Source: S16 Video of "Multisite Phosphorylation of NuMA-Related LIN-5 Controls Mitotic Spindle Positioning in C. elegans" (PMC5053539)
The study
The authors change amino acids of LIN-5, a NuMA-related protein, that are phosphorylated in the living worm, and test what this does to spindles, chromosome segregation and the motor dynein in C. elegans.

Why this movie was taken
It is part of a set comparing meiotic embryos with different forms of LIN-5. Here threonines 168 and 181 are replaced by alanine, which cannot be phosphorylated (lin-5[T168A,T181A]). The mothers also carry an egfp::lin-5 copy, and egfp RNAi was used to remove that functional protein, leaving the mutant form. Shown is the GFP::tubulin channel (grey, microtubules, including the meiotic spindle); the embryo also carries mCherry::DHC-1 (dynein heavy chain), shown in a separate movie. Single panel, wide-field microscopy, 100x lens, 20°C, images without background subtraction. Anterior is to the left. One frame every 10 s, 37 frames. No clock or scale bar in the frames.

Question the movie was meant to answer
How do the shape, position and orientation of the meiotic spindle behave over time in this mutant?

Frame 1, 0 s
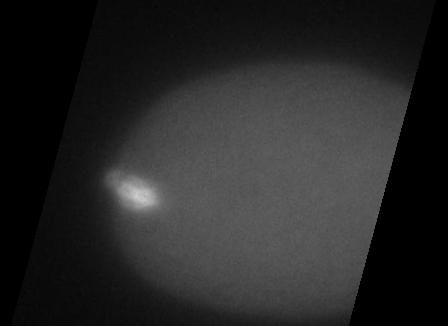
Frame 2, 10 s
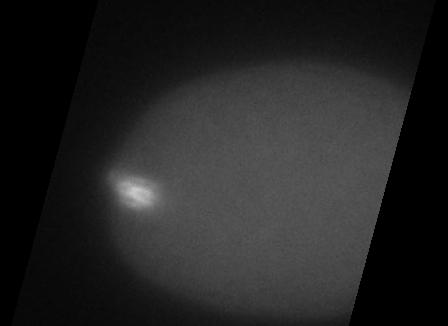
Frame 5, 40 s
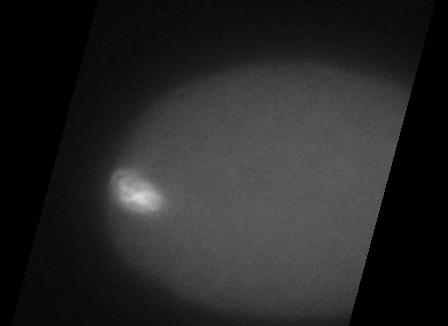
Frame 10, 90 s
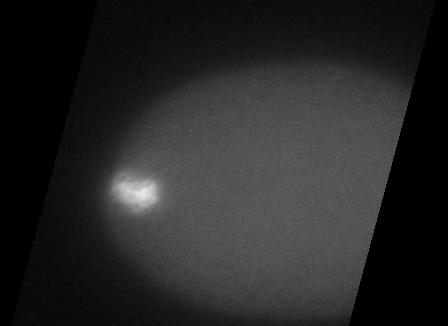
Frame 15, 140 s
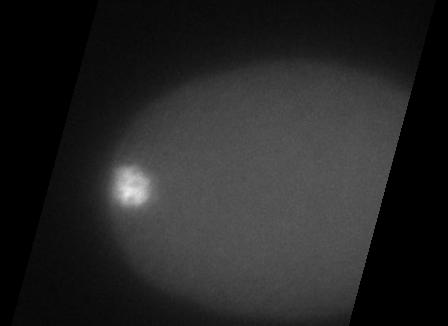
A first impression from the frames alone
A full-length spindle points inward on one end, swings toward perpendicular, then tips back before it shortens. Frames: the array is already oblique at 0 s (about 65° to the cortex by the notes). It swings to about 80° by 60-90 s while keeping its length, and is back near 60° by 120-130 s. The cortical end stays in place throughout. Known: in wild type the metaphase spindle lies along the cortex, and dynein-dependent rotation follows APC-driven shortening. Inference: the order of turning and shortening is uncoupled here. One pole stays held while the rest rocks, as if LIN-5[T168A,T181A] permits attachment, or early weak pulling, but not a sustained turn. Alternatives are a misplaced metaphase spindle, cytoplasmic flow, or tilt in depth. This is one embryo, and its earlier history was not filmed.

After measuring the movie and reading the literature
One mutant egg spindle starts nearly end-on
In the one worm egg filmed with this LIN-5 mutation, the elongated spindle already points into the egg at the first frame instead of lying along the edge; it wavers by about 20 degrees, and its apparent tipping back comes as it loosens and rounds up, so a true swing and return is not shown.

The tests that would settle this finding cannot be run here: there is no depth stack, no pole or chromosome marker, no earlier footage and no second embryo of this genotype. The one positive control for rotation failed: the shortened wild-type tubulin outline stays along the cortex while its dynein foci visibly turn. Outline angle is therefore used only while the spindle is elongated.

A C. elegans meiotic spindle normally lies along the cortex, then shortens and turns perpendicular by dynein. The first reader saw a full-length mutant spindle point inward, swing and tip back, and inferred uncoupling of turning from shortening around a held pole.

The inward-pointing start is real, in 1 of 4 embryos measured and 1 of 1 with this mutation. The axis lies 61-82 degrees to the cortex for 110 s and is steep at every threshold. Wild type lies at 0-15 degrees and the phosphomimetic embryo at 7-20. The LIN-5-depleted embryo is compact and undecided: its early fibres are steep but poorly ordered.

The swing is about 20 degrees in both outline and fibres, against scatter of 5-9, and fibres peak earlier than claimed. Meanwhile the array grows, as wild type's does. Wild type also leans to either side (by eye). The tip back coincides with falling length and a bundle jutting out, and outline angle then spans 23-89 degrees by threshold. Against this reading, fibre direction also returns, to 50 degrees, so a real partial return is not excluded.

The 'held' end is a dim bump or arc, distinct from the bright body, with a fainter counterpart in wild type. It may be a first polar body, which would make this meiosis II; that is untested. Dynein in this embryo is diffuse, and the paper counts 0 of 17 mutant embryos with dynein foci. Attachment or weak pulling has no positive evidence.

I favour, as inference, a growing, loosely focused spindle that happened to lie obliquely. Splayed poles and failed rotation after LIN-5 or dynein loss are known from PMC8963883; the source reports failed rotation and some elongated meiosis II spindles, and Fig 7B shows only a rounded still. What remains new is one steep, full-length spindle before shortening, with no cause shown. Several direct earlier papers could not be opened.

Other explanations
1. Rigid rocking about a held cortical pole by residual pulling (about 12%). For: outline and fibres both change about 20 deg, and fibres also return. Against: the 'held' end is a dim separate bump or arc; no dynein focus (0 of 17 embryos); no turn starting from a cortex-parallel state was seen; wild type also leans to either side at frames 3 and 5 (by eye).
2. Tilt in depth or focus change (about 18%). For: wide-field, single plane, with width, length and brightness all changing. Against: a steep in-plane axis in every one of frames 1-12. Could account for the 20 deg swing; no test available.
3. Meiosis II array beside a first polar body or remnant that distorts the outline (about 12% as the main cause). For: dim tubulin bump without clear dynein; the paper notes elongated meiosis II spindles. Against: the bright 70-80% core, without the bump, is still steep. Stage is not given.
4. Flow or embryo movement (about 3%). Cortex tangent stays at 87-94 deg in frames 1-15.

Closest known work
Nearest, opened: PMC8963883. Dynein-AID, lin-5 RNAi and aspm-1 RNAi give splayed acentrosomal poles and improper rotation; dynein loss lengthens spindles; dynein-depleted meiosis II oocytes filmed live show dynamic unfocused poles and no rotation (n = 9). Same: loss of this pathway, splayed arrays, misorientation. Left as new: only a steep full-length spindle before shortening, in one embryo of this allele.
PMC13692239 (passages): kinesin-depleted metaphase spindles at variable distances from the cortex; shortening and dynein recruitment accompany rotation. Differs: position and another motor.
PMC7571700 (passages): controls rotate to perpendicular before anaphase; cites a parallel start and dynein pulling.
PMC8225387 (passages): nothing useful on orientation.
Not open: PMC6826043, PMC2688855, PMC3216336 and PMC2683744, among them the most direct earlier work, so 'not reported' is limited to what was read.

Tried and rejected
Dynein channel of this embryo (S18) as an independent axis: steep but scattered, 38-83 deg in frames 1-13, at aspect only 1.06-1.31 and measured from the vertical without sign, so too round to settle the swing. Fibre coherence mostly falls below 0.4 after frame 14, so later angles were not used. Positive control for rotation failed: in wild-type frames 28-36 the tubulin outline stays 0-6 deg to the cortex although dynein foci visibly rotate in frames 23-28; the outline does not report the pole axis once shortened, so this movie cannot say whether the mutant later rotated. S13 measurements that go against 'absent in LIN-5 loss': steep fibres in frames 1-4 and outline 82-88 deg in late frames 25-33, the latter with the same limit. Repeated or saturated frames: not found.

